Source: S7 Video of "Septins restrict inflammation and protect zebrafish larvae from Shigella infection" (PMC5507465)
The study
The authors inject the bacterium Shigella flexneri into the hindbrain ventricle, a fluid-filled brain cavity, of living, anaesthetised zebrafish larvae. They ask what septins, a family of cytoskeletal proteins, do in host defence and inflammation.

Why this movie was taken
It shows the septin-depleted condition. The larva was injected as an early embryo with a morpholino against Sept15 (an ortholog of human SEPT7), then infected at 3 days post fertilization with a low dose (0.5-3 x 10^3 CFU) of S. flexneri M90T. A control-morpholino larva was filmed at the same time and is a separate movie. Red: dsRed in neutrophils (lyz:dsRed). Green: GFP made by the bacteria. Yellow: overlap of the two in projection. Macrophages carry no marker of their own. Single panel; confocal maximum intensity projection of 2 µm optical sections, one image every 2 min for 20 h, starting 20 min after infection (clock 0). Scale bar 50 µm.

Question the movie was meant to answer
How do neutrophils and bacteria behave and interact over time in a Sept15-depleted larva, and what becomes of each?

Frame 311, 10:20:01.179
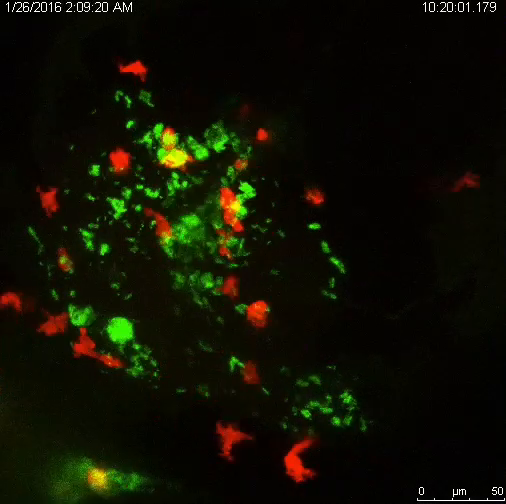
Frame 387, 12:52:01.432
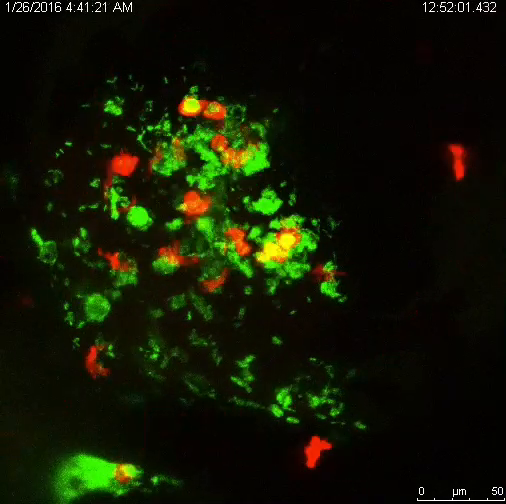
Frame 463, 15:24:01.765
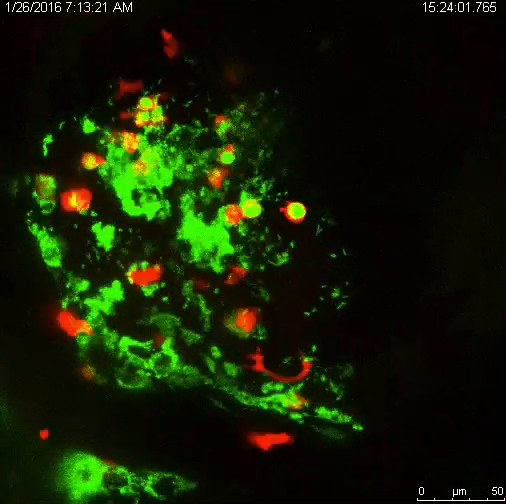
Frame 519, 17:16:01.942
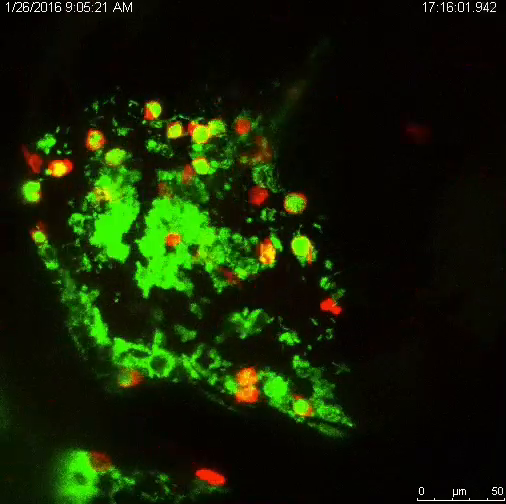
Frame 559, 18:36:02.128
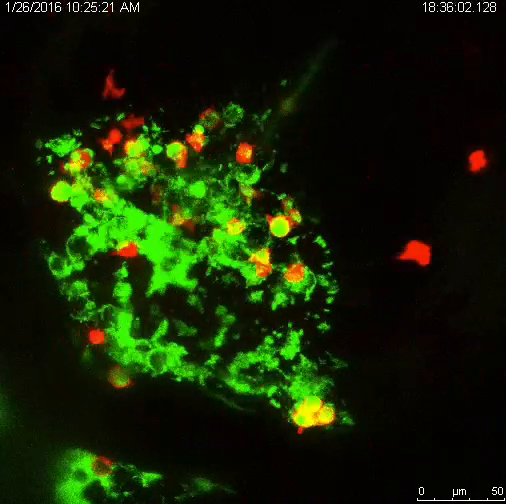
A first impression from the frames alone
Neutrophils here appear to progress from dsRed-dominated to GFP-filled with only a dsRed rim. Seen: at 12:00 the cells at this site are dsRed cells with a yellow core. At 12:32-13:08 they are yellow, at 13:44 one is a ring around a GFP core, and at 14:48 several touching spheres have large GFP cores and thin rims. Inference: bacterial content may expand until cytoplasm is pushed to the rim, meaning growth inside neutrophils. Continued uptake, or loss of dsRed from a leaking cell, would give the same series. Identity of single cells between the sheets is not certain.

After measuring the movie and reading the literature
Bacteria-filled neutrophils: growth inside them not proven
In one septin-depleted zebrafish larva, neutrophils come to hold large balls of bacteria, but only one of three neutrophils that could be followed gained bacterial signal while free of visible outside bacteria, so growth inside them is possible but not shown.

The cells are real; the growth is not established. The deciding test, green rising in an isolated neutrophil with constant red, was met by 1 of 3 followed cells, and by neither part of the one cell inside the claimed window.

At 12:00 (frame 361) this site holds red neutrophils with small yellow cores. By 14:00-15:24 it holds smooth green spheres about 10 µm wide with a thin red rim. The red channel alone shows a ring, and some cells push out red tails and move.

Across the field, the median core doubles from 4.3 µm at 8-9 h to 8.9 µm at 17-18.7 h, then is 8.5 µm (476 non-independent detections). This fits growth, but equally larger meals.

The single cells disagree. Cell A shows no growth in width or green, loses red from its core and in total, and often touches bacteria. Cell B, with almost no bacterial contact for an hour, gains about 13% green with constant total red, but widens by only 0.7 µm, and its core red does not fall. Cell C starts and ends at the same width from 527 to 601; a fit including an insecure earlier frame gives a small rise in green and width, but total red rises too. Both colours are clipped, so brightness growth cannot be read.

The order 'red-dominated, then rim-only' is not a reliable clock. Core red in B and C rises and falls several-fold, the rim/core ratio across the field stays near one, and core red is unrelated to core size. Cells also trade places, so the reader's series mixes individuals.

Scavenging is almost as likely. Unlabelled green balls exist earlier and are touched by neutrophils; the legend says neutrophils engulf dying macrophages early in this movie, though it says this fails by 6 hpi, and earlier work reports it. I caught no such engulfment here.

Filled neutrophils are visible in the high-dose movie and were not found in the control-morphant or low-dose movies, but the detector misses the visible high-dose cells, so absence is weakly supported. With one larva per condition, no septin cause can be claimed.

The paper reports failed clearance, notes green bacteria accumulating in neutrophils at high dose, and shows these cells without comment in Fig 2F. Large bacteria-filled neutrophil phagosomes with dividing bacteria are known for S. sonnei. What is left is the sizes over time and two filled cells lasting 1-2.5 h.

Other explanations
1. Engulfment of GFP-full dying macrophages or bacterial clumps, about 38%. FOR: dsRed-negative GFP balls exist earlier with neutrophils touching them (frames 241-315); the legend says neutrophils in this movie engulf dying macrophages (dsRed- GFP+), and PMC3764221 reports it; cell A already has a large core at the start and touches free bacteria; 2 of 3 followed cells have bacterial contact. AGAINST: the legend says this engulfment fails by 6 hpi; 0 clean engulfments of a ball were caught at this site; cell B gained GFP without visible contact. No macrophage marker, so untested.
2. dsRed leakage from dying neutrophils, about 7% as the main cause. FOR: cell A loses about 12% of dsRed. AGAINST: flat in B, rising in C, rho of total dsRed with core diameter +0.21 across the field; some cells still move tails.
3. Projection, clipping, turning and cell swapping make the whole series, about 10%, and certainly part of the rim/core change. FOR: core dsRed swings reversibly in B and C; identities change. AGAINST: the ring is present in many consecutive frames, and cores are larger later.

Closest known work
Nearest: PMC6980646 (opened, matched passages): S. sonnei collected by zebrafish lyz:dsRed neutrophils in large phagosomes (Fig 5A legend), with intact, dividing bacteria in neutrophil phagosomes by electron microscopy at 3 hpi and cell death. Same reporter and site; differs in species, time (3 h against 12-20 h) and no septin depletion.
PMC5507465 (source, opened): green bacteria accumulate in neutrophils at high dose; Sept15 morphants fail to clear. No per-cell measurement found.
PMC3764221 (opened, matched passages): S. flexneri in zebrafish, engorged phagocytes, growth in macrophages and other cells, neutrophils engulfing dead infected macrophages.
PMC8078660 (abstract only): S. aureus niche in zebrafish neutrophils.
Left as new: only the size of the filled cores over time and the persistence of 2 followed cells, in one larva.

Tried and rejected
Tracking one cell from 361 to 463: failed, because cells cluster and swap at 363-391, 423-445 and again at 481-497. Automatic backward link from 601: before about 525 it landed on a dim neighbour, so C is used only from 525-527, and its fitted trend, which includes 523, is not relied on. A simple dsRed-leak model: supported in A only, not in B or C. Rim/core ratio as a clock: rejected, no trend in the field and reversible within cells. Repeated or spliced frames: none found among kept frames (minimum mean frame difference 4.4). Green bleed into red was corrected with an estimated factor of 0.24, not a calibrated one. The cross-movie detector fails its own positive check in S3 (visible cells, 3 hits). Literature: searches found no report of this time course, but covered open papers by title and abstract only.

